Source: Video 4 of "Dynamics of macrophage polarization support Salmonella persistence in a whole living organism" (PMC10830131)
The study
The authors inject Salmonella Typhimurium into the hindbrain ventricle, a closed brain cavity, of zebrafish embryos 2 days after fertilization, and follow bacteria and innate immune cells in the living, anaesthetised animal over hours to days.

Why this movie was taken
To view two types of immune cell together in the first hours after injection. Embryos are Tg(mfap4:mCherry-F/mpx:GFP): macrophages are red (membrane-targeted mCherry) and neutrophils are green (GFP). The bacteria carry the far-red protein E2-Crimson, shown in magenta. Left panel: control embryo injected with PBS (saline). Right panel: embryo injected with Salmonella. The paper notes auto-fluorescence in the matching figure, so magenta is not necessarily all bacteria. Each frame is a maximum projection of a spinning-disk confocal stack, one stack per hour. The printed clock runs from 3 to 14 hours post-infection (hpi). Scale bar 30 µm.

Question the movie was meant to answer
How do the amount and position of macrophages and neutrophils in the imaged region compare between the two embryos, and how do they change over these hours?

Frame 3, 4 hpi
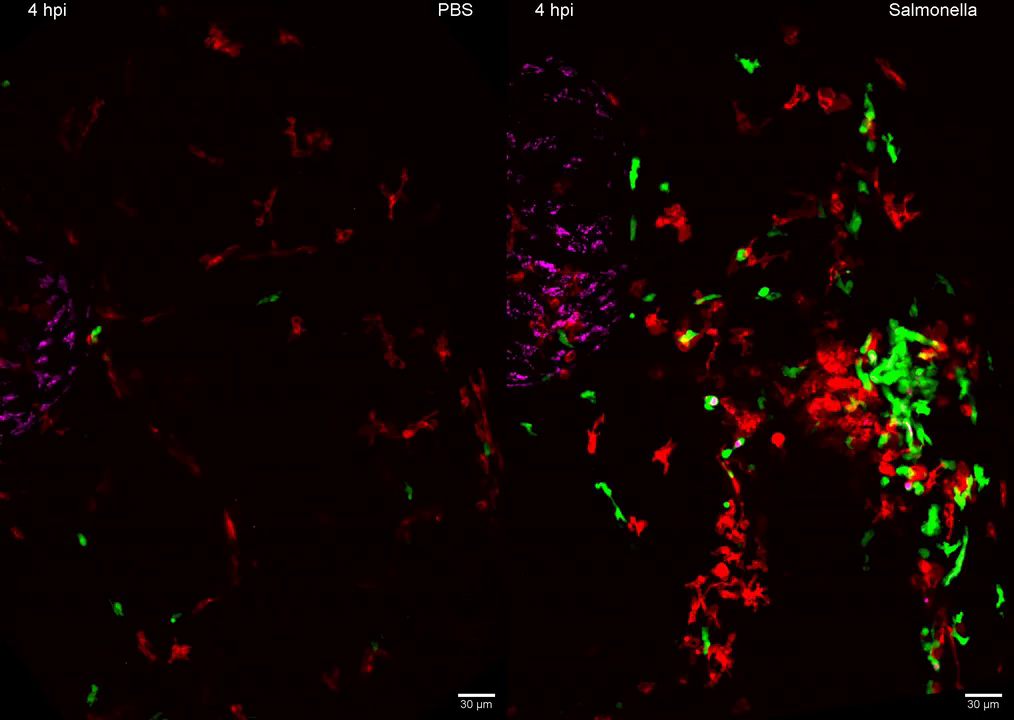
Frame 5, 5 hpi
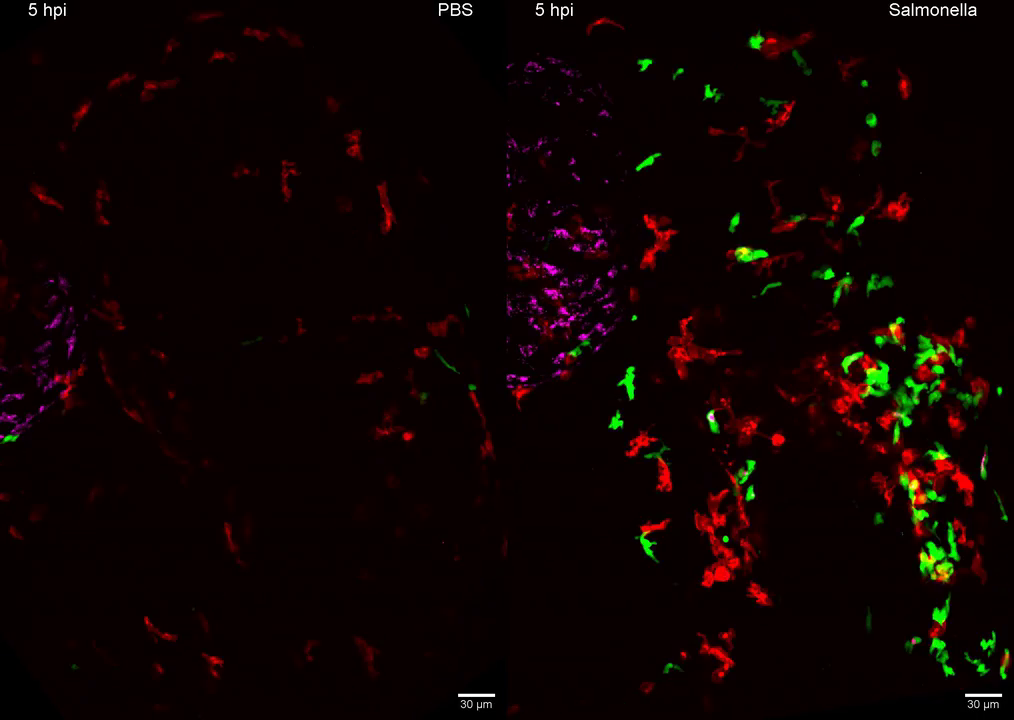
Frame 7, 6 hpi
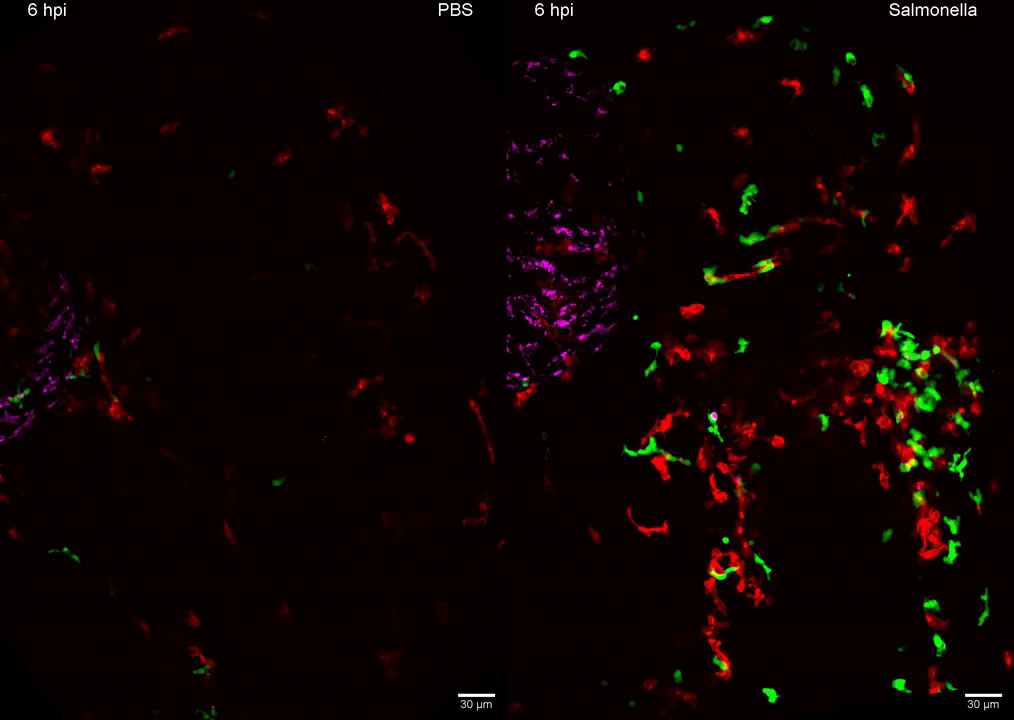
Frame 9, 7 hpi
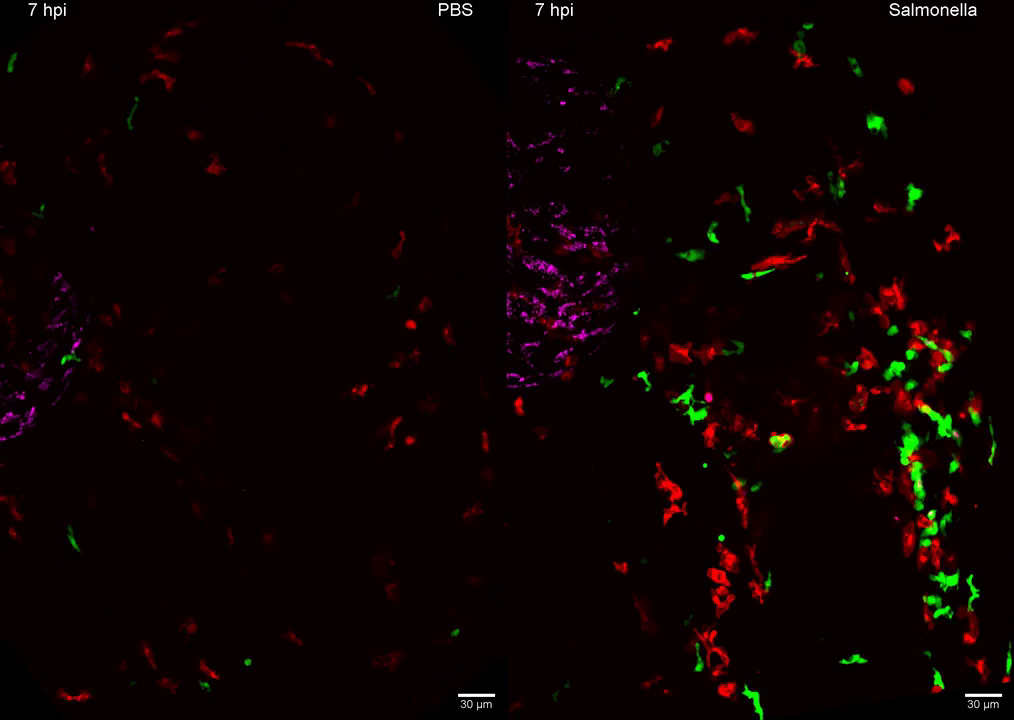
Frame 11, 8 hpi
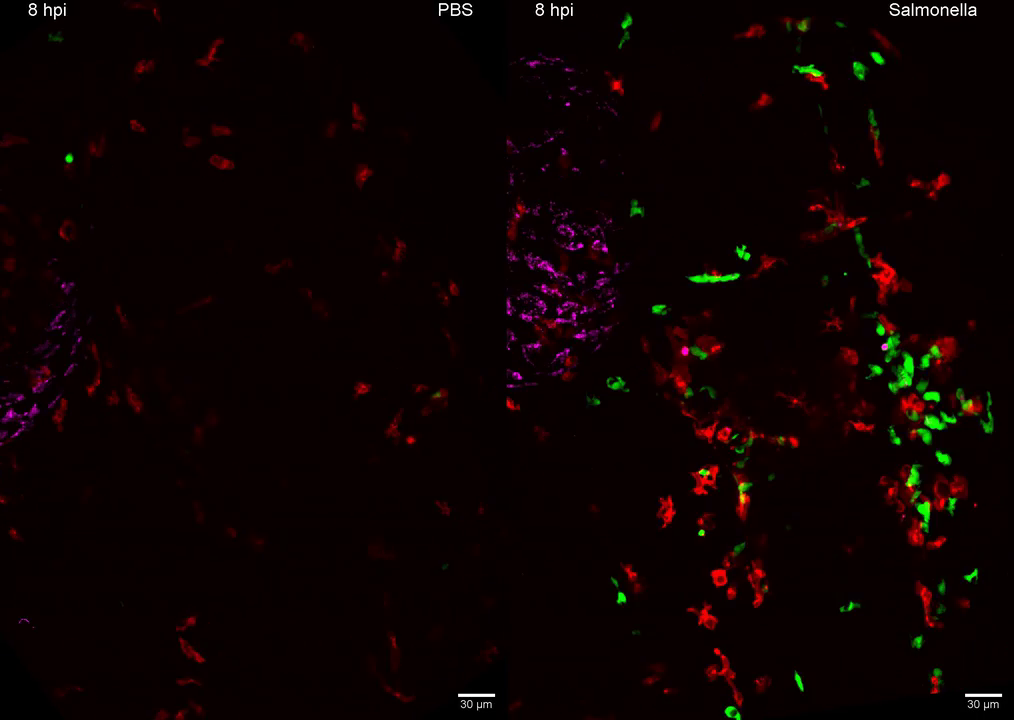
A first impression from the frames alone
A probable bacterial load stays in a near-stationary neutrophil, then persists without GFP and starts to move. Seen: at 4, 5 and 6 hpi an E2-Crimson spot overlaps a neutrophil that shifts only about 15 µm. At 7 hpi a compact spot lies within about 15 µm of that place, with no GFP around it. From 8 to 12 hpi a similar round, GFP-negative spot appears at different places, tens of micrometres apart, in the same small region. Inference: this may be one history in which an infected neutrophil stalls, loses its cytoplasmic GFP by lysis or engulfment, and its cargo passes to a motile, weakly labelled host. Known: Salmonella can survive in macrophages, and neutrophils can hand other microbes to macrophages. The notes describe the pieces; the sequence from slow carrier to GFP loss to mobile cargo would be a transfer route. Hourly frames do not prove identity.

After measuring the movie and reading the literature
Bacterial spot seems to leave a neutrophil
In one infected fish, one bright clump of probable Salmonella overlapped a green neutrophil in three hourly frames, was next seen close by without green in it, and was then found at places tens of micrometres apart, but hourly images cannot show whether another cell ate it, the neutrophil dropped it, or neutrophils had only been touching it.

Neutrophils and macrophages both swallow Salmonella in this cavity, so what happens to bacteria when a neutrophil dies or leaves is a fair question. The first reader picked out one probable bacterial load that seemed to change hosts. The pixels support the description for one spot in one embryo. At 4, 5 and 6 hpi a compact E2-Crimson spot overlaps a GFP-positive cell; at 7 hpi it is about 16 µm away with no GFP in it, and its core stays GFP-negative in all six frames to 12 hpi. Core GFP falls from 106 to 7 between 6 and 7 hpi. At both hours it is the only bright spot outside the eye area, so identity across the switch is strong. Later links are weaker: steps are 10-44 µm, another bright spot appears without a bright precursor at 8 hpi, and the spot dims at 11-12 hpi. Drift is negligible, and the saline embryo has no such spot outside its eye strip.

The interpretation is less secure. No macrophage is shown: mCherry around the spot does not exceed that at random positions. The GFP object neither shrinks nor fades from 4 to 6 hpi, and at 7 hpi a large GFP cell lies about 5 µm away. Engulfment of a dying carrier, hand-over by a living one, and simple departure all fit; none can be tested at one frame per hour.

Video 3, neutrophils with DsRed Salmonella every 3 minutes, is the useful control, and it cuts both ways. Loads there turn yellow and back to red as neutrophils touch or cross them. One late load is GFP-negative in 136 of 140 samples and moves 18-47 µm per hour. So one overlap does not prove residence in a neutrophil, and motility without GFP needs no transfer. None of four tracked loads shows the full sequence. However, passing contacts never gave three positive samples one hour apart (0 of 154 for three spots), whereas a load in a neutrophil cluster gave 5 of 13. This favours real carriage at 4-6 hpi, with the caution of one fish, overlapping triplets and an event chosen after viewing.

The source paper shows bacteria in both cell types and total cell volumes; the passages and figures examined neither follow a load nor describe transfer. The signature is known: engulfed bead-laden zebrafish neutrophils lose EGFP rapidly while the cargo persists, and fungal spores pass between living cells. The best reading is one possible Salmonella example of a known kind of exchange, carriage then separation at about 55%, with the recipient unseen.

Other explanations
1. Never inside a neutrophil: neutrophils repeatedly touched or overlay an infected GFP-negative cell in the projection. About 30%. For: in Video 3 loads flip between yellow and red (13-32 transitions per track) and stay bright when GFP leaves. A late load is GFP-negative in 136 of 140 samples, never positive twice running, and moves 18-47 µm per hour, so a mobile GFP-free load needs no hand-over. Against: three overlaps in a row and a tight-fitting GFP cell at 4 hpi.
2. A living neutrophil dropped or handed over the load (shuttling- or trogocytosis-like). About 20%, within the 55% above. For: GFP did not fade, and an intact GFP cell lies beside the spot at 7 hpi. Against: neither contact nor tether is resolved.
3. Different spots were linked. About 10%, mostly a risk for 7-to-8 and 10-to-12 hpi. For: a bright spot appears without precursor at 8 hpi, and the spot is much dimmer at 11 hpi. Against: single bright candidate at 6 and 7 hpi.
4. Autofluorescent debris, noise or drift. About 5%. PBS has no such spot and the eye is stable; debris caused by infection is not formally excluded.

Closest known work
PMC6746390 (opened, passages) is the nearest: zebrafish with mpx:EGFP neutrophils and mCherry macrophages. Fungal conidia pass from live neutrophils to macrophages (shuttling); separately, bead-laden neutrophils are efferocytosed with rapid EGFP loss and persistent cargo dye. Same: reporter logic and the GFP-lost, cargo-kept signature. Different: fungi or beads, transfer directly seen, another injection site. It states that routes can be told apart only at high spatial and temporal resolution, and cites Yersinia and Leishmania exploiting efferocytosis and Salmonella passing between macrophages. Left as new: only a possible single Salmonella example, with the recipient unseen.
PMC12830592 (opened, passages): neutrophil and macrophage death pathways in Salmonella-infected zebrafish; no load transfer in the passages read. It cites a preprint on neutrophil-derived asc speck transfer to macrophages (not opened).
PMC6010348 (search opening only): roles of neutrophils and macrophages with Talaromyces in zebrafish.
PMC12229712 (search opening only): macrophages capture live neutrophils infected with Porphyromonas gingivalis.

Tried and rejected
Drift: ruled out for the steps by eye registration. Autofluorescence: no equivalent spots in PBS outside the eye. Macrophage host: mCherry around the spot not above random positions. General GFP loss from loads: rejected; the bright right-side spots at 8-14 hpi keep GFP on or beside them. A repeat in Video 3: the cluster spot was too crowded to follow. A first Video 3 linking merged tracks after gaps and was replaced by exclusive linking. The late-spot run begins with two bright spots present, so an early identity swap is possible.

